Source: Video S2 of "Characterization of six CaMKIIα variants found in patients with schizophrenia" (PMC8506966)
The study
The authors take six variants of the kinase CaMKIIα found in patients with schizophrenia and test subunit assembly, binding to the NMDA-receptor subunit GluN2B, synaptic targeting, autophosphorylation, kinase activity and expression. CaMKII normally forms 12-subunit holoenzymes through its association domain; the R396stop (R396st) variant lacks a significant part of that domain.

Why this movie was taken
It is a light-induced co-clustering assay in live HEK293 cells co-expressing untagged CRY2olig (a light-activated clustering protein), wild-type CaMKII fused to CIBN and mCherry (red, the bait), and GFP-tagged CaMKII R396st (green). Blue light is used to cluster CRY2olig and recruit CIBN to it; overlap of red and green appears yellow. Single merged two-colour panel. By the methods, images are deconvolved maximum projections of short z-stacks (0.3 µm steps), at 32°C, and quantified 1 min after first blue-light exposure. The movie's frame interval is not stated, and no clock or scale bar is visible in the frames supplied.

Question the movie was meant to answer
After blue light, how are the red bait and the green variant each distributed in the cells, and do their distributions match?

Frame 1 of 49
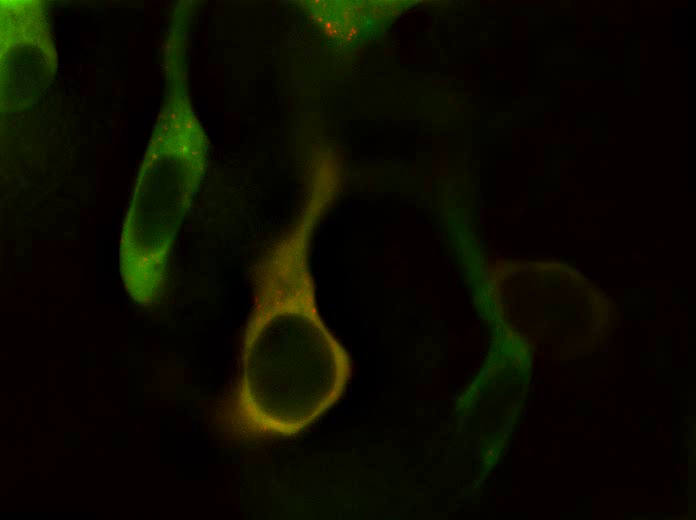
CaMKIIα subunits normally join through their C-terminal association domains into 12-subunit holoenzymes, and the assay asks whether the truncated R396st subunit can still join wild-type ones. Blue light makes CRY2olig oligomerise and bind CIBN, so it should gather the CIBN-mCherry wild-type bait into clusters. GFP-R396st carries no light-sensitive tag and should follow only if it associates with the bait.

At this point both proteins are mostly dispersed through the cytoplasm. The central cell expresses both at substantial levels, and they fill its cell body and process almost evenly. That overlap shows only a shared compartment, not binding. Its nucleus is much dimmer, as expected if the large bait assemblies cannot pass nuclear pores; the tagged variant, even as a monomer of roughly 70 kDa, would probably enter slowly. Expression varies between cells, with several neighbours dominated by GFP-R396st.

A few small mCherry puncta already dot the cytoplasm of the central cell and some neighbours, mostly without an obvious GFP counterpart. They may be the first light-induced clusters, since the blue light that excites GFP also activates CRY2olig, or pre-existing aggregates or mCherry-containing lysosomes. The central cell, with abundant dispersed bait, should be the most informative one.

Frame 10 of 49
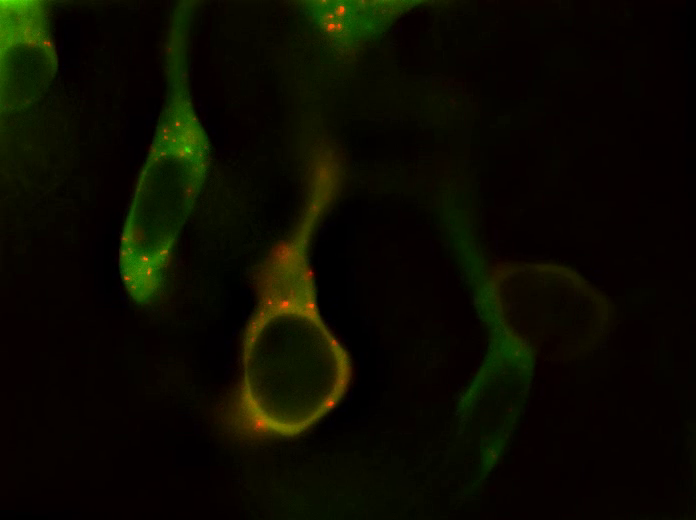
Light-activated CRY2olig is now gathering the wild-type bait. In the central cell, faint mCherry specks first become more numerous, then give way to fewer, larger and brighter clusters around the nucleus, at the cell edge and in the process. Small oligomers probably capture more CIBN-bait and fuse when they collide; because each bait holoenzyme carries many CIBN tags, it can cross-link several CRY2olig assemblies. Clusters also multiply at the lower end of the elongated neighbour and enlarge in the cell above. This growth favours light-induced clustering over lysosomes or static aggregates for most of the early puncta.

GFP-R396st does not visibly follow. It stays spread through the cytoplasm, while the clusters stand out as mCherry-rich rather than matched in both labels, and the central cell's remaining diffuse signal looks slightly more GFP-weighted, as expected if bait alone is being withdrawn. This suggests that the truncated association domain joins wild-type holoenzymes poorly, though weak recruitment could be hidden beneath the diffuse GFP.

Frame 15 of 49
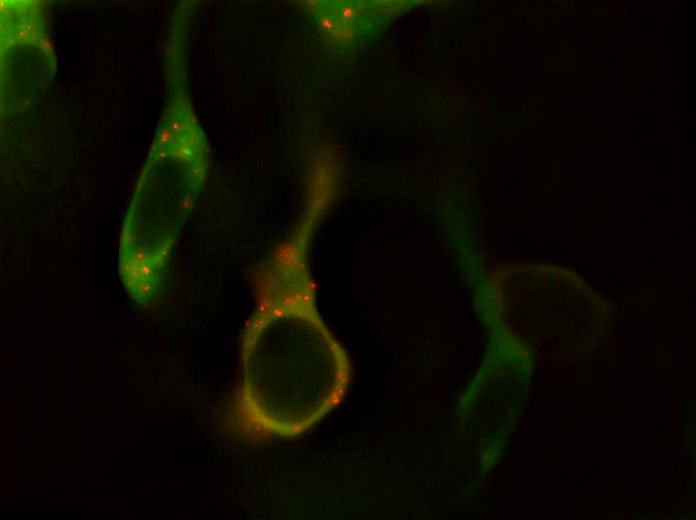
The bait clusters are being rearranged rather than simply enlarging. Frames 10 to 14 look identical and the change arrives at frame 15, probably a single new time point, so individual paths cannot be traced. In the central cell, more small mCherry clusters now line the cytoplasm above the nucleus and along one flank, while the bright compact cluster at the lower edge is replaced by a broader, faintly ringed patch. The ringed patch below the process, already hazy at frame 10, looks the same. Rings of this kind are a defocus pattern, so these are probably compact clusters above or below the focal range rather than dispersing ones. New clusters probably keep forming while others diffuse or are carried by organelles. The elongated neighbour now shows fewer clusters at its lower end, consistent with fusion or movement out of focus.

GFP-R396st still fills the cytoplasm without a matching rearrangement. The orange-yellow look of some clusters in the GFP-rich neighbour comes from bait lying over diffuse GFP: bait there is typically about 1.8 times its surroundings, while GFP differs by only a few percent. Poor association with the bait remains the better reading.

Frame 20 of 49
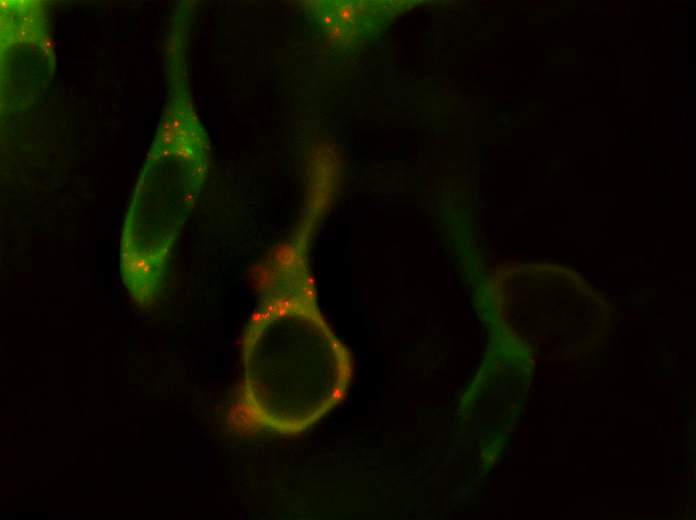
The bait clusters are coarsening again. Along the central cell's flank, several small mCherry clusters have given way to one bright one, and those above the nucleus have grown larger, brighter and more crowded. In the elongated neighbour, the scattered lower clusters have drawn into a tight group. Probably small clusters meet in the thin cytoplasm around the nucleus and stick, since multivalent CIBN-bait holoenzymes can bridge them, while dispersed bait keeps adding. The change again arrives as a single step, so fusion is inferred rather than seen.

The ringed, out-of-focus patch at the central cell's lower edge has become distinct and shifted outward, and a second one has joined the patch below the process, so part of the bait now sits in compact clusters above or below the focal range.

GFP-R396st remains diffuse. In the brightest central-cell clusters the bait is about three times its surroundings, but GFP shows no consistent rise, which strengthens the case for weak association with wild-type subunits. The orange-yellow group in the GFP-rich neighbour likewise lacks a matching GFP group. That cell does have one GFP-rich body above its nucleus, but it was there at frame 1, before the bait had gathered, and lies beside the nearest bait cluster rather than on it.

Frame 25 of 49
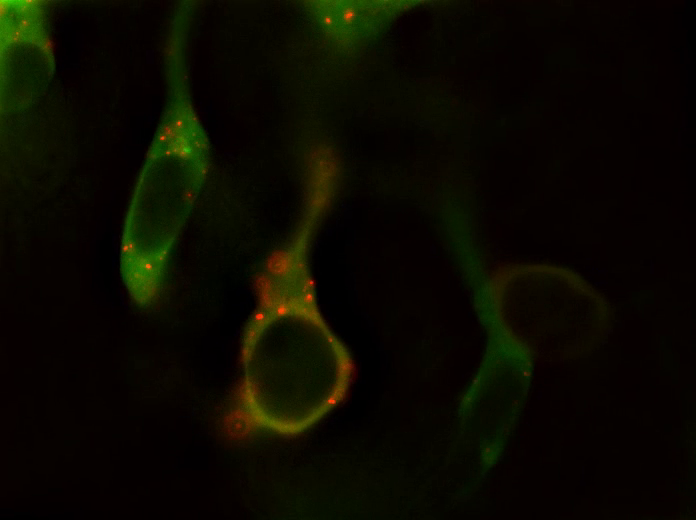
The wild-type bait clusters continue to coarsen and move. Above the central cell's nucleus, the crowded row of mCherry clusters is now mainly two compact, bright ones, with fainter specks down the adjacent flank. Nearby clusters probably met and stuck through multivalent CIBN-bait holoenzymes, though some may have spread along the flank or left focus; another single-step change hides their paths. The defocused clusters also shift, so they remain mobile. A punctum at the edge of the dim spindle-shaped cell, faint before, has brightened, although that cell's diffuse mCherry is barely above background. The rounded cell next to it carries more diffuse bait yet forms no cluster, so bait level alone does not decide which cells cluster; unlabelled CRY2olig, which varies unseen, may matter more.

In the elongated neighbour, the tight lower group has given way to one bright cluster and a pair at the cell edge, so its earlier gathering was probably at least partly crowding, not fusion.

GFP-R396st still fills the cytoplasm without forming matching clusters; the two bright central-cell clusters hold two to three times the surrounding bait but no extra GFP. The yellowish patch above the neighbour's nucleus is a GFP-rich body, present since frame 1, with bait clusters beside it, so it is not light-induced co-clustering.

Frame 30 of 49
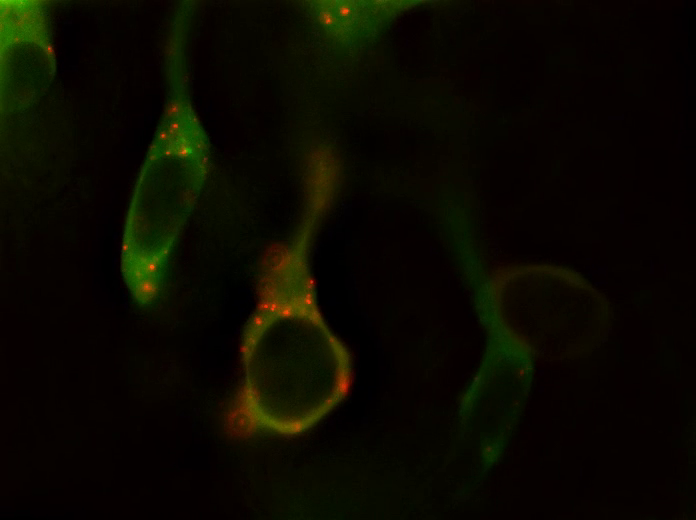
The wild-type bait clusters are mobile and are redistributed more than they merge in this step. Above the central cell's nucleus, two clusters remain close to where the compact pair sat, somewhat dimmer, and a new touching pair of small ones lies between them, making a row. Assemblies probably arrive from nearby cytoplasm or from outside the focal range and come to lie side by side; break-up is possible but less likely for multivalent CIBN-bait assemblies. Along the opposite side of this nucleus, the lower flank cluster has faded while a hazy one higher up has brightened, consistent with movement along the flank or in depth. A larger cluster also appears near the elongated neighbour's lower tip.

GFP-R396st still fills the cytoplasm and does not form a matching row: at all four clusters the bait is roughly two to three times its surroundings while GFP stays at the local level. The GFP-rich body above the neighbour's nucleus persists, with a bait cluster just beside it rather than on it; it predates clustering, so it is not evidence that the bait recruits the variant. Orange spots, such as the one at the central cell's lower rim, can be explained by bait overlying diffuse GFP, so weak association remains the better reading.

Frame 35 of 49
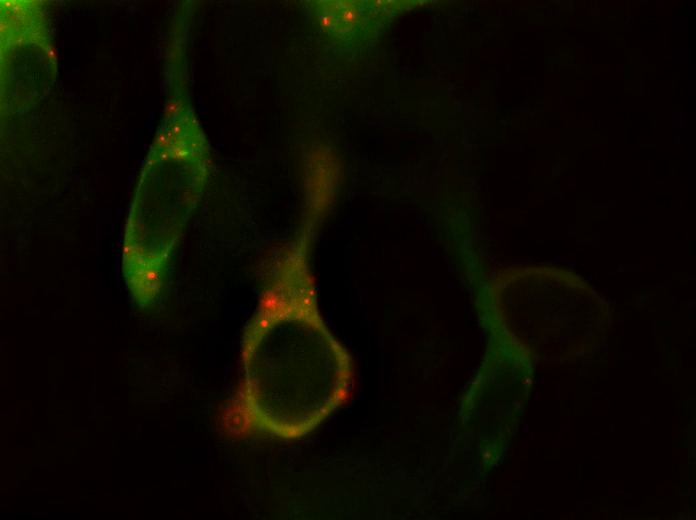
The wild-type bait clusters keep changing place in one step, and movement in depth now looks like a large part of it. In the central cell, the row of small mCherry clusters above the nucleus has given way to one large, slightly hazy cluster and one compact one, while the ringed, out-of-focus cluster beside the base of the process has faded. That cluster may have moved toward the focal plane, or the row may have merged; the single step cannot separate these. The flank cluster is now smaller and lower, and the ringed one at the lower edge persists. In the elongated neighbour, one of the two lower clusters has brightened while the one nearest the tip has nearly vanished, leaving a faint halo, consistent with merging or loss of focus.

GFP-R396st still fills the cytoplasm. Even the new large cluster, which should hold much bait, is mCherry-rich with no obvious GFP enrichment, so the variant probably associates only weakly with wild-type subunits.

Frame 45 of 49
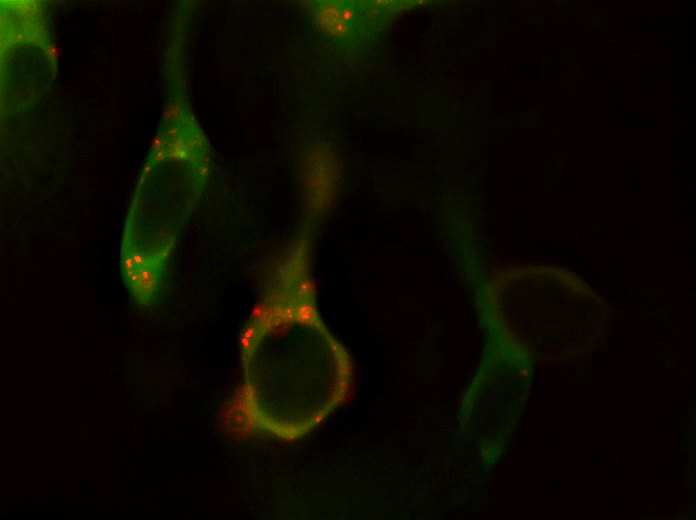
The wild-type bait clusters are still being redistributed, in two steps (near frames 40 and 45), and much of the change again reflects movement in depth. In the elongated neighbour's lower end, hazy ringed clusters appear first, then a group of several compact mCherry clusters. This makes loss of focus likelier than merging for the sparse clusters I saw there at frame 35. In the central cell, a touching group now sits at the shoulder beside the nucleus and a large ringed cluster at the base of the process, while the opposite flank cluster has dispersed into haze and specks or left focus. The touching group is caught at only one time point, so it may be sticking, about to fuse, or merely overlapping in projection.

GFP-R396st stays diffuse and forms no matching group: in the touching clusters the bait is almost three times its surroundings, while GFP there is no higher than in the cytoplasm around them. Ringed clusters look orange, probably because their spread mCherry light overlies cytoplasmic GFP, while compact ones remain mCherry-rich. Poor assembly of the truncated variant with wild-type subunits still fits best, though weak recruitment cannot be excluded.

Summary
CaMKIIα subunits normally join through C-terminal association domains into 12-subunit holoenzymes. Blue light oligomerises CRY2olig, which captures the CIBN-mCherry wild-type bait; GFP-R396st should follow only if it joins bait-containing holoenzymes. At frame 1 both proteins are mostly dispersed in the cytoplasm, with small mCherry puncta already in several cells. By frames 10–15 the bait has gathered into brighter clusters in the central and elongated cells. The pattern changes in single steps every five frames, ten time points in all, so real times and individual paths are unknown. Clusters coarsen around frames 20–25, form a row with a new touching pair at frame 30, and form large or touching groups by frames 35–45. Movement in depth explains part of this, as ringed, defocused clusters show, so fusion is inferred. Below the central cell's process, diffuse mCherry falls by about 40% by frame 45, although the cell's total mCherry falls only about 8%, as expected if bait is withdrawn into clusters. GFP-R396st stays dispersed through the cytoplasm; its slower overall loss of signal is probably mostly bleaching.

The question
The wild-type bait redistributes from mainly diffuse to punctate, while GFP-R396st stays diffuse, so their distributions do not match after clustering. Frames 1, 15, 25, 30 and 45 show this best in the central cell, where compact clusters hold roughly two to three times the surrounding bait without a consistent rise in GFP. The even overlap there at frame 1 reflects a shared cytoplasm, not binding. In the GFP-rich neighbour, GFP over the bait clusters is typically within several percent of the cytoplasm around them; its one GFP-rich body, above the nucleus, was present at frame 1 and mostly lies beside the nearest bait cluster. This movie has no positive control, but in a companion movie of the same assay the GFP-tagged CaMKII gathers at the same spots as the bait and nearly in proportion to it, so strong recruitment would be visible here. Published work with this assay likewise found that wild-type CaMKIIα co-clusters with the bait and a subunit lacking the whole association domain does not (PMC5882894). Poor assembly of R396st with wild-type subunits therefore fits best; weak recruitment beneath the diffuse GFP remains possible.

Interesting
First, bait clusters sit in touching groups (central and elongated cells, frame 45), perhaps because multivalent holoenzymes make them gel-like and slow to fuse. Confidence is low, as the group is caught at one time point and overlap in a projection could look the same; faster 3D imaging and photobleaching recovery would test it.

Second, GFP-R396st is dimmer in the nucleus than in the cytoplasm but less excluded than the bait: in the central cell the nuclear signal is about a quarter of the cytoplasmic one for GFP and about an eighth for mCherry. In the companion movie both labels are almost absent from the nucleus. A small, unassembled R396st subunit leaking slowly through nuclear pores would explain this, and a monomeric CaMKIIα without its association domain showed increased nuclear localisation (PMC5882894). Out-of-focus light and display settings could contribute; native gels and fluorescence correlation spectroscopy would test it.

Third, the dim rounded cell beside the spindle-shaped one forms no obvious clusters, whereas the spindle cell, with less diffuse bait, shows a few. A simple threshold of bait therefore does not explain the difference; the rounded cell may lack the unlabelled CRY2olig, or its clusters may lie out of focus. I am fairly sure of the difference but not of its cause; a spectrally distinct CRY2olig tag and single-cell expression measurements would test it.

